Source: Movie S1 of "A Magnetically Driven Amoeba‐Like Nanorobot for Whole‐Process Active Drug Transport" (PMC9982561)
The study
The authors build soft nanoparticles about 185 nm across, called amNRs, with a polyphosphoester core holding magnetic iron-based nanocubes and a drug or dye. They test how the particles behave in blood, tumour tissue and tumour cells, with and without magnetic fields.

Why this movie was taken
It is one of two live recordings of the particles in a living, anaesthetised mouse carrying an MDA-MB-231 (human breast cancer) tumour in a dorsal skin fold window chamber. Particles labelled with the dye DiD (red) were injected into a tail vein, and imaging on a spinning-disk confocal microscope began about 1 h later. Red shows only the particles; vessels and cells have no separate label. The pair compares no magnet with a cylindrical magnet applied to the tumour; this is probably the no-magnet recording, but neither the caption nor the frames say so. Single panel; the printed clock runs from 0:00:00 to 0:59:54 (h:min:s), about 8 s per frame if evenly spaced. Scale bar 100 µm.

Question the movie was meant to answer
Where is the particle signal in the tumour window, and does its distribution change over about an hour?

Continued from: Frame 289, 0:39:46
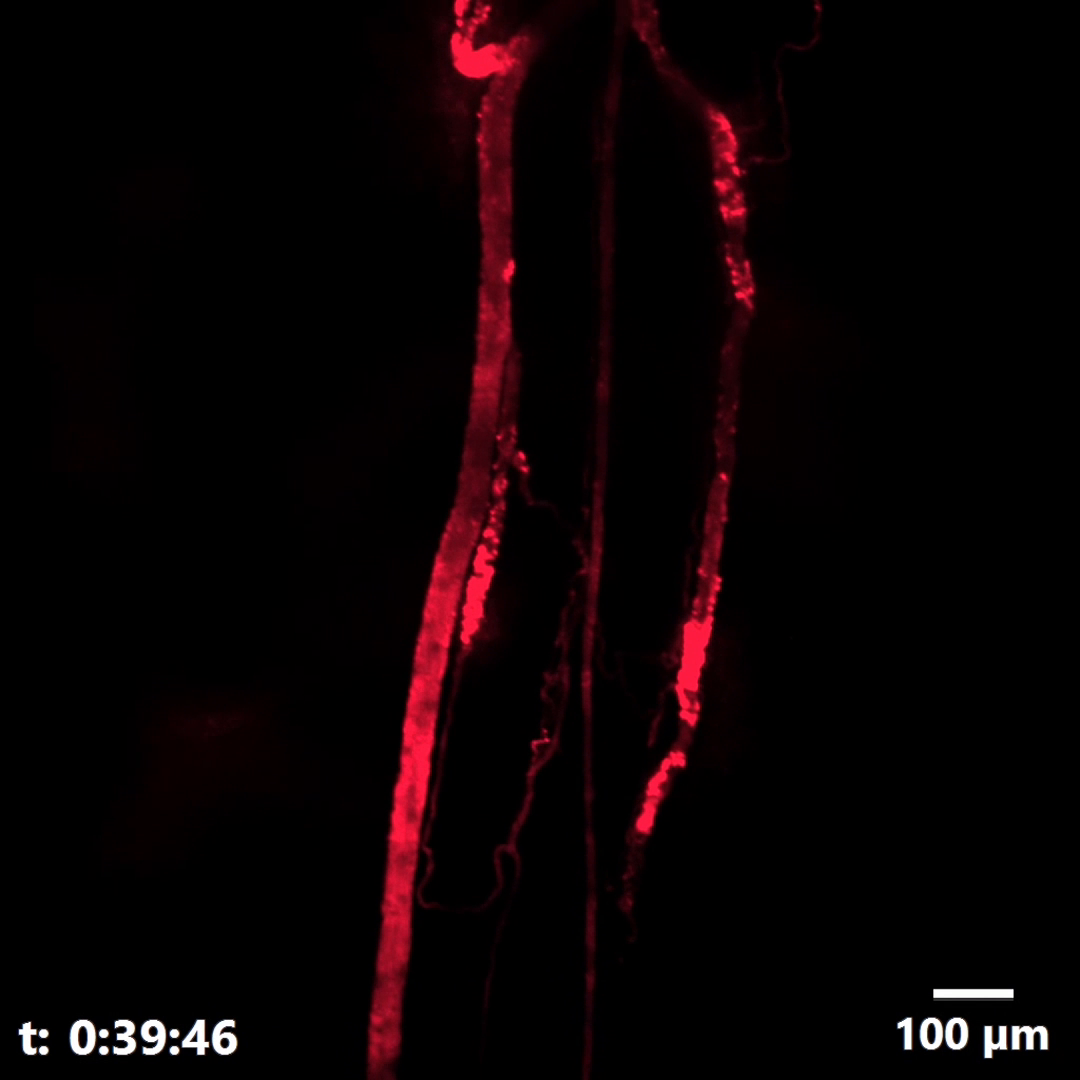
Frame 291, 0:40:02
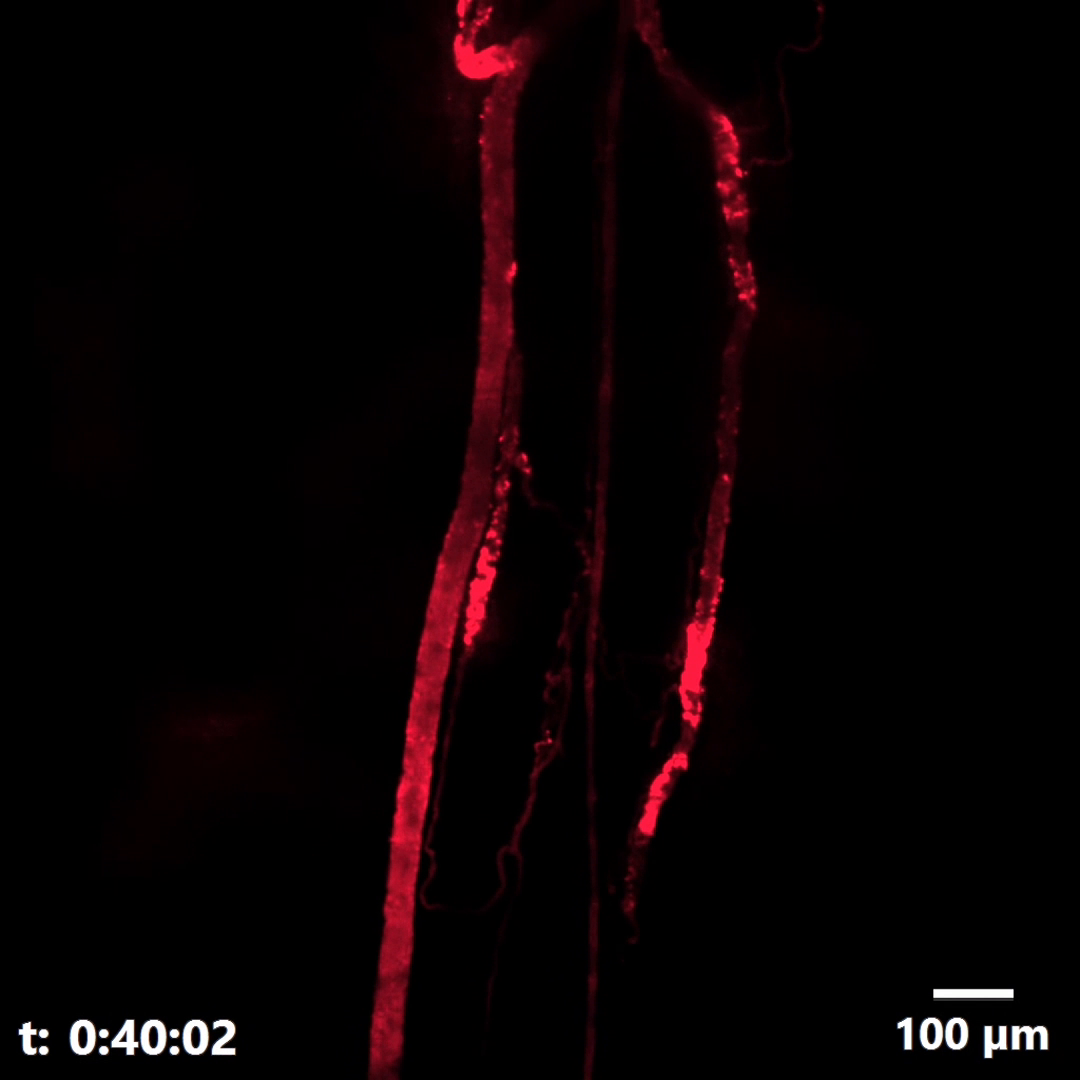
The amNRs stay within the same vessels over these 16 s, and blood signal in the wide vessel below the bend steps down again, as the tissue shifts by a few micrometres. The speckled segment beyond the far vessel's tapering end becomes slightly clearer at the same time. This opposite pairing has accompanied earlier flickers, so small tissue movements, perhaps from breathing or muscle tone, are probably carrying vessels at different depths through focus. Neither clearance nor a local change in blood composition would readily link these separate vessels in this way.

The bright body at the kink of the winding capillary does not dim with the blood and keeps its new bent form. It is therefore a distinct object, such as a particle-laden cell or a plug, rather than a stretch of capillary that happens to be in focus.

Grains in the side channel look more separated but keep their order, as expected if particles are retained there and only their blur has changed. The capillary beside the far vessel's topmost cluster remains traceable, and the faint tissue haze is unchanged.

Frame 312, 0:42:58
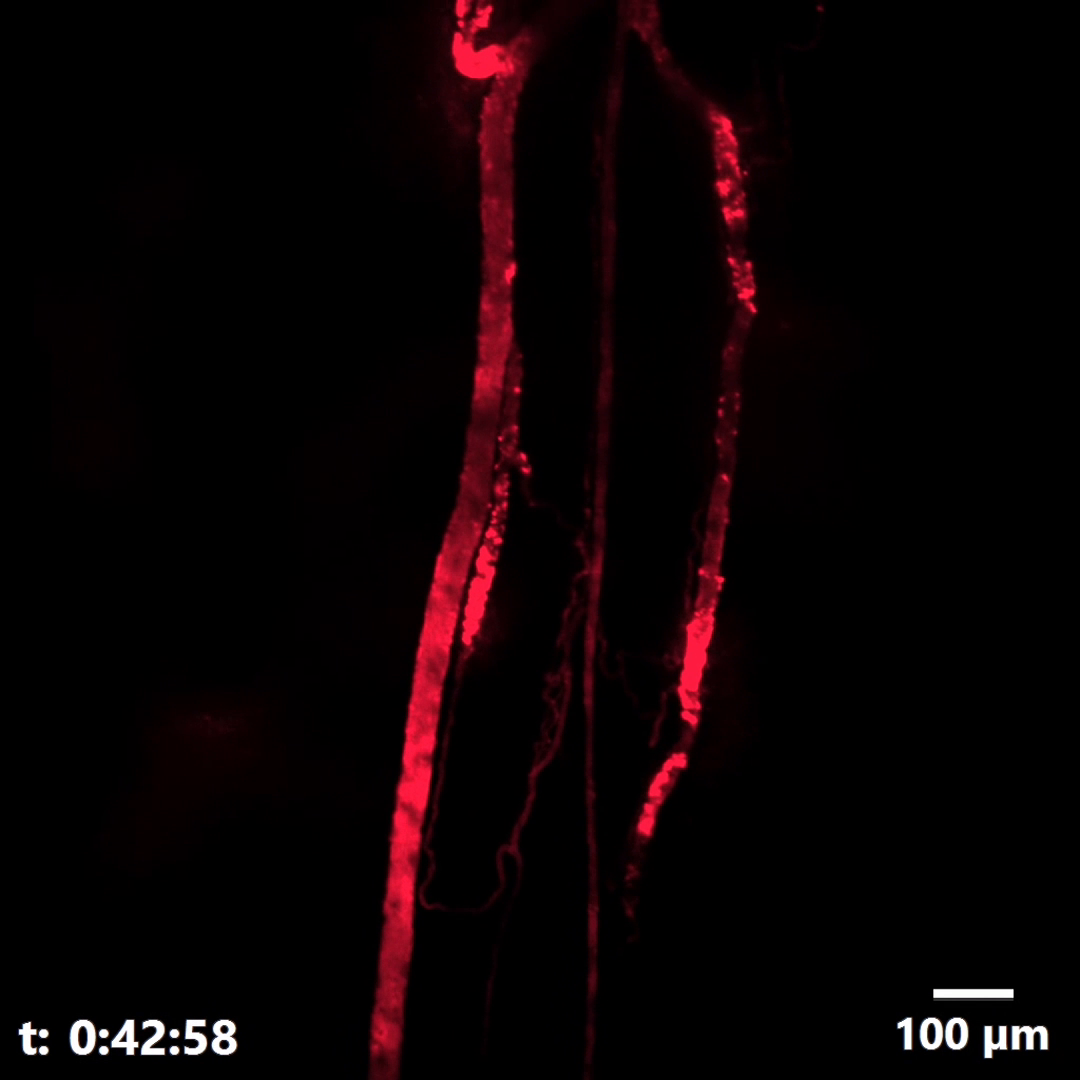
The bright body in the winding capillary leaves. It still spans the kink and its side branch at 0:40:27, and by the next frame, about 8 s later, it is gone while the capillary itself stays in view. Sudden release fits a particle-laden cell or plug dislodging and being carried off, which implies some flow in this branch.

Blood signal in the wide vessel and straight vessel rises over these three minutes, and unlike the earlier flickers the rise persists across many frames. More particles in the plasma is unlikely so long after injection, so a slow focal drift is the simpler cause. In the brighter blood, dark cell-sized patches can be followed creeping along the lumen, one of them at about 7 µm per minute. This is near the pace of leukocytes crawling on venule walls, about 9 to 17 µm per minute for patrolling monocytes (PMC5742122).

The capillary beside the far vessel's topmost cluster switches off, on and off again, from focus or intermittent flow. Grains along the far vessel's middle stretch look more distinct, some at its edges, which fits particles held at the wall. The main deposits keep their positions, and the diffuse tissue haze widens by about a tenth.

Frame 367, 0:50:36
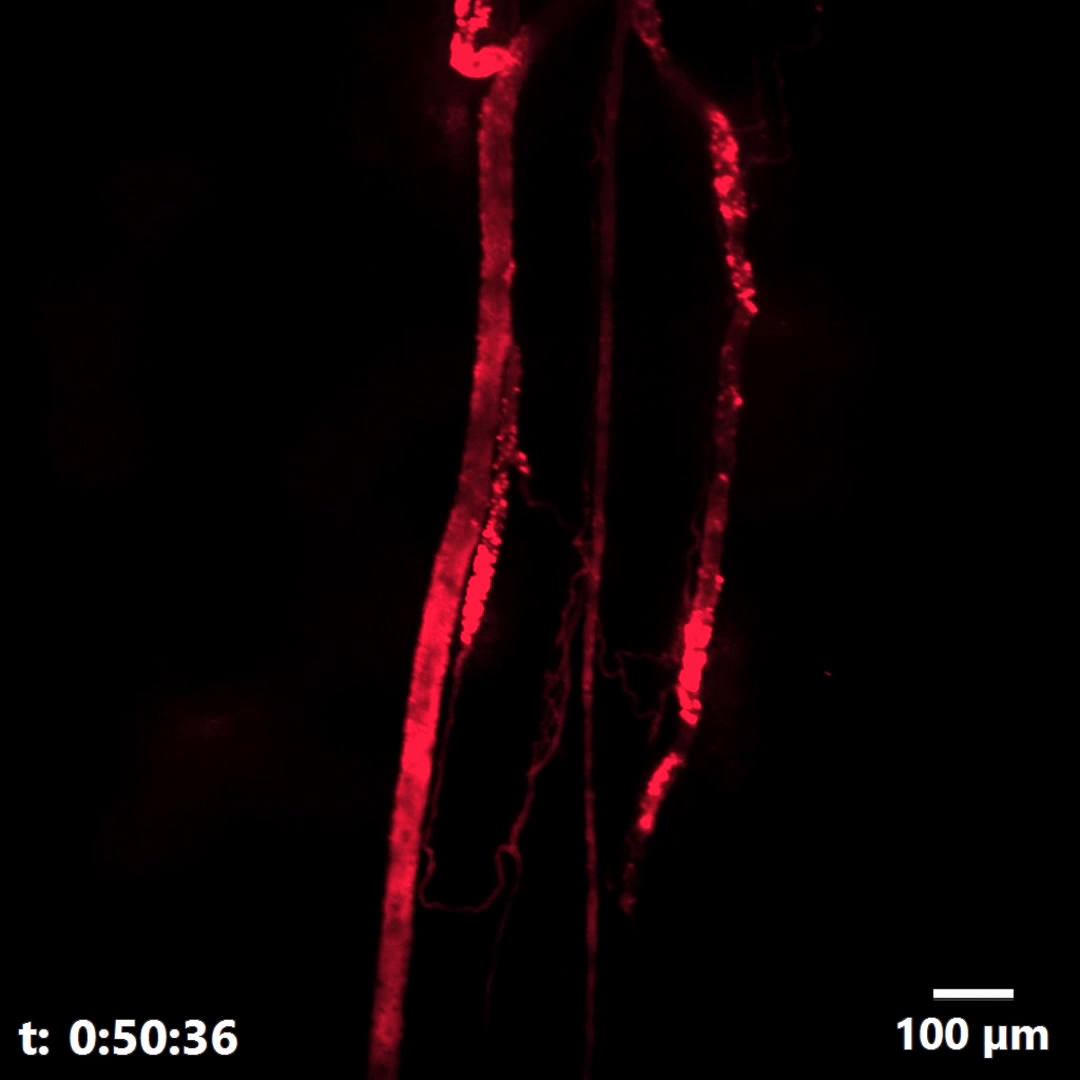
The deposits grow over these seven and a half minutes. Grains multiply in the smooth upper part of the side channel, the far vessel's topmost cluster becomes fuller, and a bright, ring-like group of grains forms midway along the far vessel, where there had been only small spots. Continued uptake by endothelium or adherent phagocytes, or arrival of particle-laden cells, would explain this. The blood is also brighter and capillaries between the straight and far vessels sharpen, so better focus contributes, but it would not readily create a new ring.

The straight vessel could be the arteriole feeding capillaries on both sides, with the deposits on the venous side, where slow flow and a wall prone to leukocyte adhesion favour retention. However, it also seems to meet the far vessel at its top, and flow direction remains unseen.

A tiny spot well outside the far vessel appears at about 0:44 and travels roughly 50 µm, at about 7 µm per minute, which fits a migrating cell carrying particles. The diffuse tissue signal grows by nearly a third in area and thickens beside the far vessel's brightest stretch. Slow escape into tissue is therefore probable, while the bright spot on the wide vessel's edge has dimmed, perhaps from focus.

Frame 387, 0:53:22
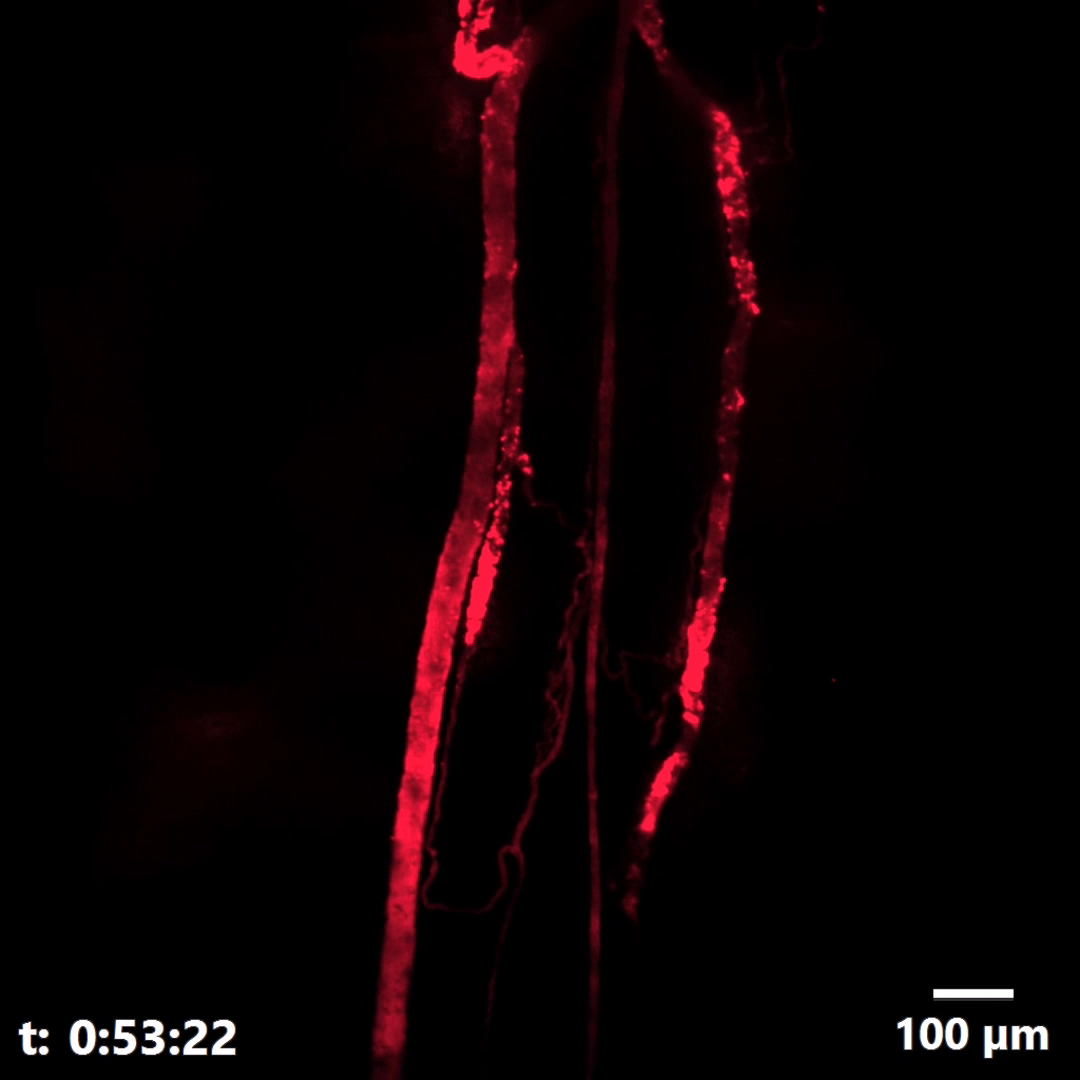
The amNRs stay in the same vessels over these three minutes, with retained deposits and circulating particles side by side. The far vessel's lower row becomes fuller and more continuous without advancing along the vessel, and side-channel grains merge in place. A focal change could do this, although fresh capture by wall-bound cells cannot be excluded. The newer group of grains midway along the far vessel stays where it formed, so it too is held.

The capillary link between the straight and far vessels stays traceable, and a thin loop near the far vessel's topmost cluster becomes easier to follow. Tissue moving through focus could explain the latter, as could intermittent capillary flow; flow direction remains unseen.

In the wide vessel, the dark cell-sized patches keep their places for a minute or more, and shift only slowly, so they are probably attached cells rather than cells passing in the blood. The tiny spot outside the far vessel slows, moving less than 10 µm, and dims, as a crawling cell that pauses or sinks out of focus would. The diffuse tissue haze widens by about another tenth, consistent with continuing slow escape.

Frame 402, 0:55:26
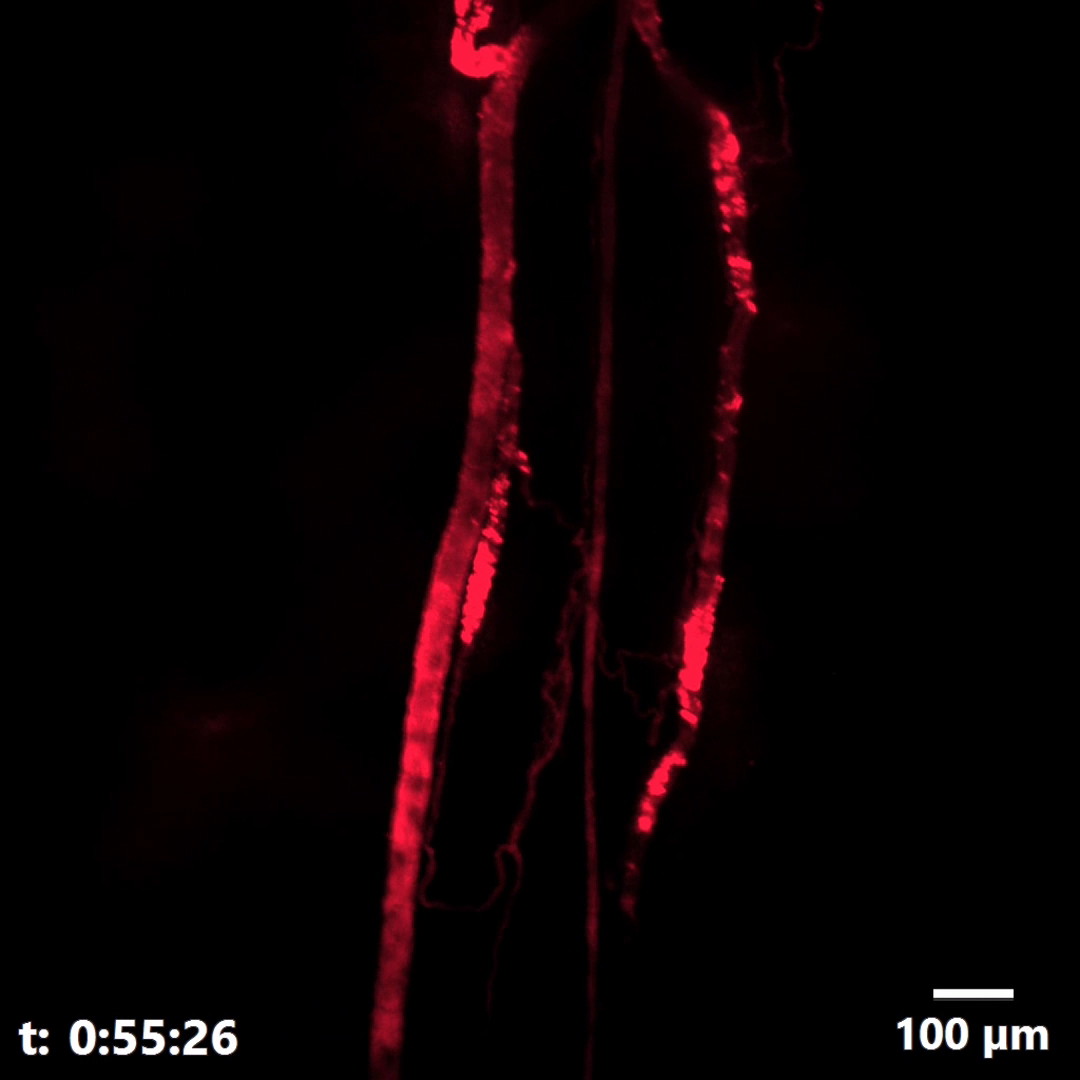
The amNRs stay in the same vessels over these two minutes, with no lasting gain in the deposits. The far vessel's lower row divides again into separate clumps that keep their places, so the particles are probably held in the same wall-bound cells or aggregates, which blur together or separate as focus changes.

Blood in the wide vessel still carries particles, but its dark patches look like bands across the lumen in the last frame, and grains in the far vessel's topmost cluster look widened. The tissue jolts by about 3 µm at that moment, so movement during the exposure smears both, and the bands need not be clusters of cells.

A second tiny spot emerges at about 0:53:30, some 90 µm outside the far vessel's lower row, and travels away from it at about 6 µm per minute. The first one, farther out, fades almost to nothing. Slow, independent movement of separate spots fits phagocytes that have taken up particles and are migrating through the tissue, more than particles leaking as a stream; whether they loaded inside or outside the vessels cannot be told. The diffuse haze grows only slightly.

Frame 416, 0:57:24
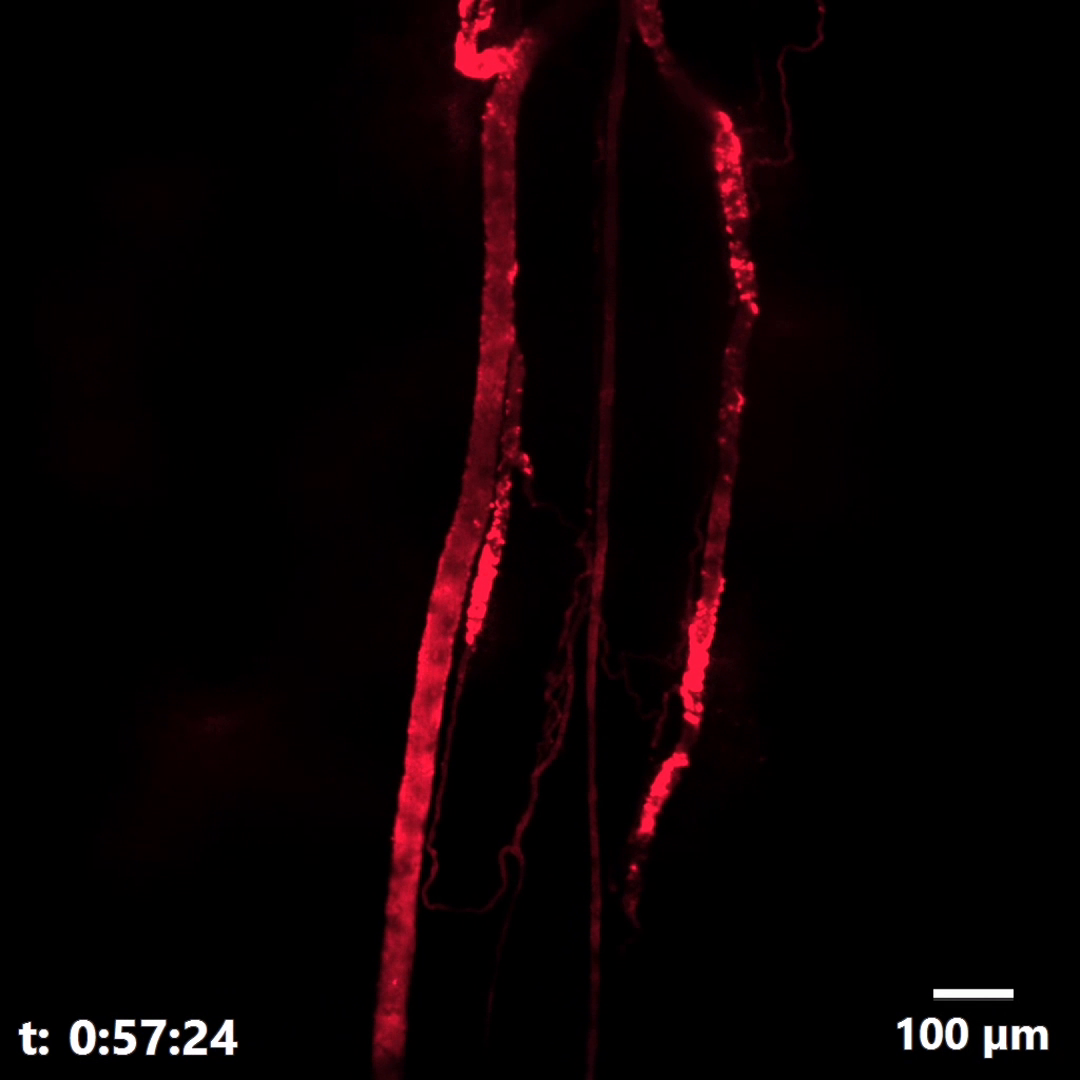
The amNRs remain in the same vessels, and the capillary route between the straight and wide vessels is now easier to follow. It loops across, runs back beside the wide vessel as a thin tube, and enters the lower end of the grain-packed side channel, where its calibre abruptly widens. A dark strip, probably wall and tissue, separates the side channel from the wide vessel along most of its length, but its upper end reaches the wide vessel's edge. The side channel is thus probably a postcapillary venule draining into the wide one, where slow flow and adherent leukocytes favour particle retention, although flow direction remains unseen.

The far vessel's lower row becomes continuous again without advancing, while grains just above separate and the capillary beside its topmost cluster sharpens. These opposing changes favour focus over capture, as does the return of the bright spot on the wide vessel's edge. A single grain beyond the tapering end brightens.

Dark patches in the wide vessel are mottled rather than banded once the tissue settles, and the same ones persist through these two minutes, as attached or crawling cells would. Both tiny spots outside the far vessel remain detectable, and the nearer keeps moving outward. The diffuse haze widens slightly.

